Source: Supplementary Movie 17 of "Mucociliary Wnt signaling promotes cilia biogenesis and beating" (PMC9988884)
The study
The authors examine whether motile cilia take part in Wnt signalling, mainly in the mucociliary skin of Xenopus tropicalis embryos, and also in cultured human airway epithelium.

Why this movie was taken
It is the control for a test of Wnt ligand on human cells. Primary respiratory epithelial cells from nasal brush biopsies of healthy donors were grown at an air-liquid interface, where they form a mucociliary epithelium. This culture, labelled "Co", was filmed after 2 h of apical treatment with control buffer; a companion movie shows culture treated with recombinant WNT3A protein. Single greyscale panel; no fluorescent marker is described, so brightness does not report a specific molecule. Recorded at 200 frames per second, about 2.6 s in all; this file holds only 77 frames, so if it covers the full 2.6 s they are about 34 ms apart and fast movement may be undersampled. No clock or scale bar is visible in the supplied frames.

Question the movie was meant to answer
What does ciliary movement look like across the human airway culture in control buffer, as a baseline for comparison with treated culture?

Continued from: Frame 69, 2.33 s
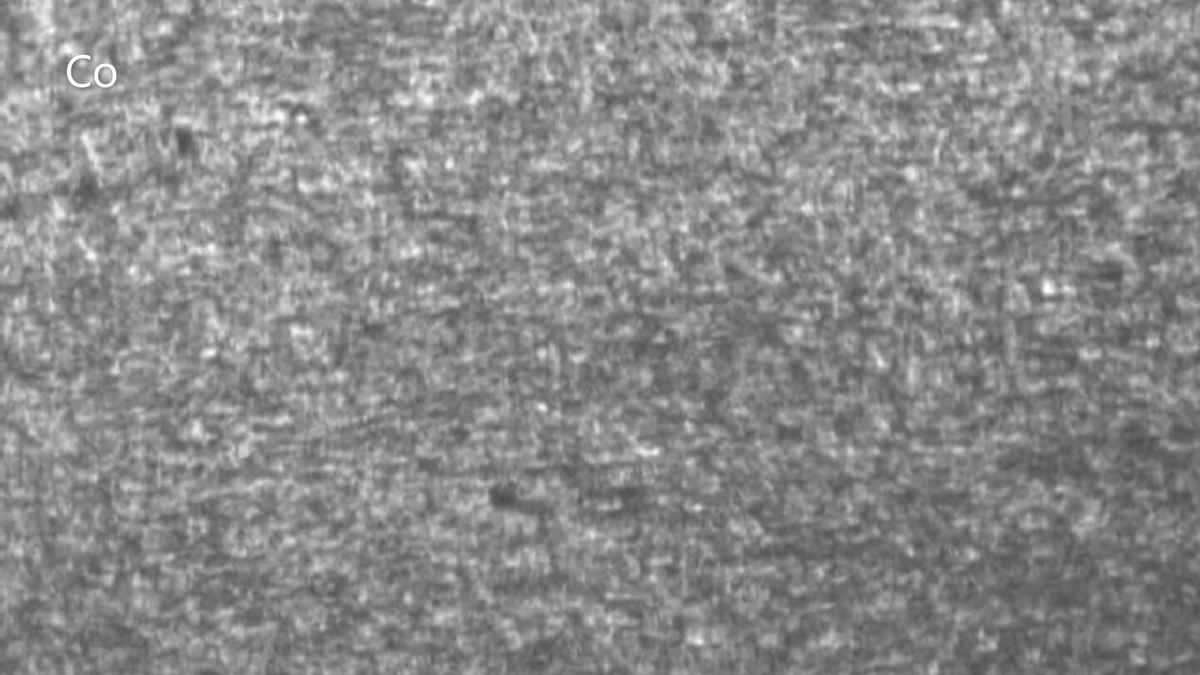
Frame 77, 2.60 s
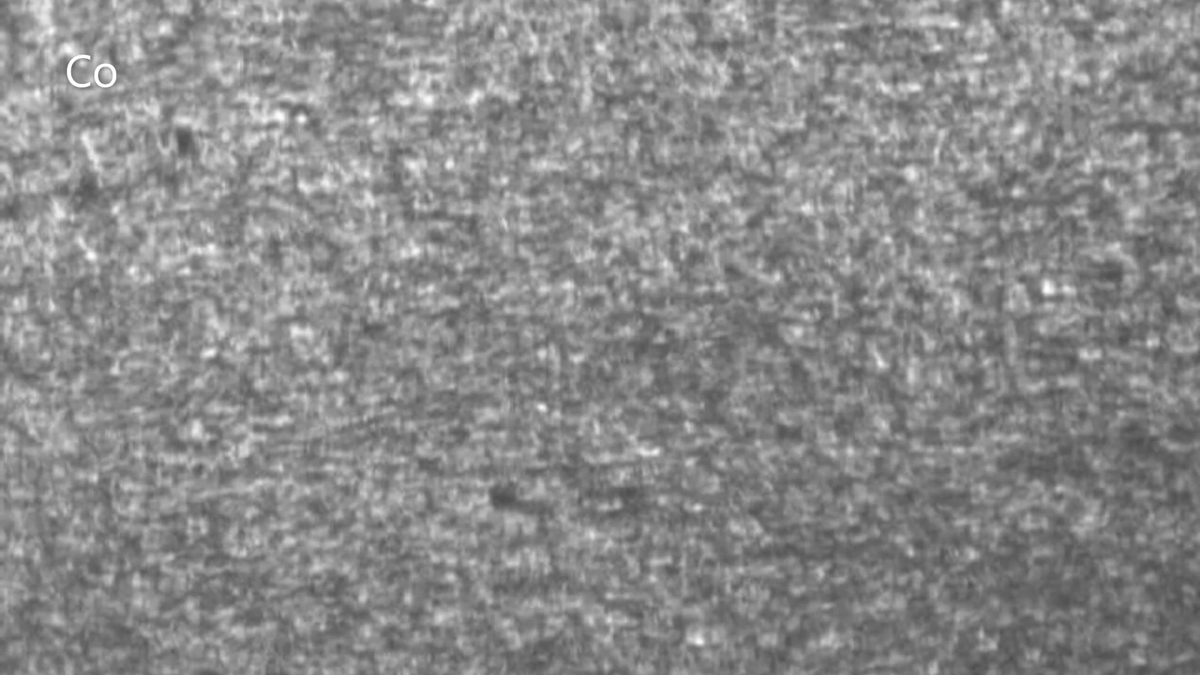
The epithelium ends as it began, with cilia beating at about 8 Hz over a still sheet: the bright clusters, curved ridge and dark spots hold their places, and the rhythm is as strong in the last second as in the first. About 21 beats pass in 2.60 s by the nominal timing. Almost every part of the culture shows this rhythm, with local rates mostly between about 7 and 10 Hz, so ciliated cells appear to be spread widely. Only the patch beside the arch-capped bright point ends with a visibly different texture, and its slow change has nearly levelled off.

For the WNT3A comparison, this culture supplies a usable baseline beat rate. Two hours is probably long enough for Wnt signalling to alter kinases and phosphorylation of ciliary proteins, but probably too short to rebuild the ciliated layer. A ligand effect would therefore more likely appear as altered beating of existing cilia than as altered cilia number, though nothing in this control tests that.

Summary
In human airway epithelium, dynein-driven bending of motile cilia moves fluid and mucus over a sheet of junction-bound cells. This buffer-treated culture beats throughout the recording: between fixed landmarks, the fine texture brightens and dims at about 8 Hz by nominal timing, roughly 21 beats in 2.60 s, with no rise or fall in rate or strength. Almost every region shows the rhythm, mostly between about 7 and 10 Hz. It is hard to see by eye because it adds only a few percent to the fixed contrast, which probably comes from cell apices, deeper layers or the culture membrane. Bright clusters, ridges and dark spots keep their places, as expected when anchored cilia push fluid over a stable sheet. From about 0.8 s one small patch slowly changes texture, nearly levelling off by the end.

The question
The movie gives a baseline: widespread beating near 8 Hz, within the 5 to 17 Hz reported for human nasal cultures at 37 °C (PMC12193728). The rhythm disappears when the frame order is shuffled. If the frames were 5 ms apart, it would be near 55 Hz, too fast for these cilia, so the 34 ms spacing is probably right. At this spacing a 21 Hz beat would look like 8 Hz, but that is above the usual range. Neighbouring points beat out of step and no sheet-wide wave or mucus transport appears. Stroke shape and amplitude cannot be read at fewer than four samples per beat. The companion WNT3A movie, examined in the same way, centres near 12 Hz (or 17 Hz if undersampled). This fits faster beating after ligand, but one movie of each condition cannot establish it; that needs the original 200 frames per second recordings from several donors and inserts.

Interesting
First, the margin of one dark spot in the interior of the culture beats most clearly, at about 8.3 Hz, and its swing shrinks to about a third between roughly 0.9 and 1.1 s before recovering. A rim beside the neighbouring dark spot flickers at about 10 Hz. I am confident of the rhythms, less so that the weakening is a phase slip between cilia; full-speed imaging of that spot would show whether they fall out of step or pause.

Second, the patch beside the arch-capped bright point is slowly redrawn from about 0.8 s while cilia there keep beating. The companion movie shows no comparable patch. A shifting mucus film, a deforming apex or local defocus would fit, and confidence in any one is low; mucin staining and a focus series would separate them.

Third, the dark spots stay put although cilia beat around them. They may be mucus plugs, dying cells or material within the sheet, rather than cargo for ciliary flow. I am confident they are still, but not of their identity. A viability dye could identify dying cells, and tracer beads would show whether this widespread beating produces directed flow.

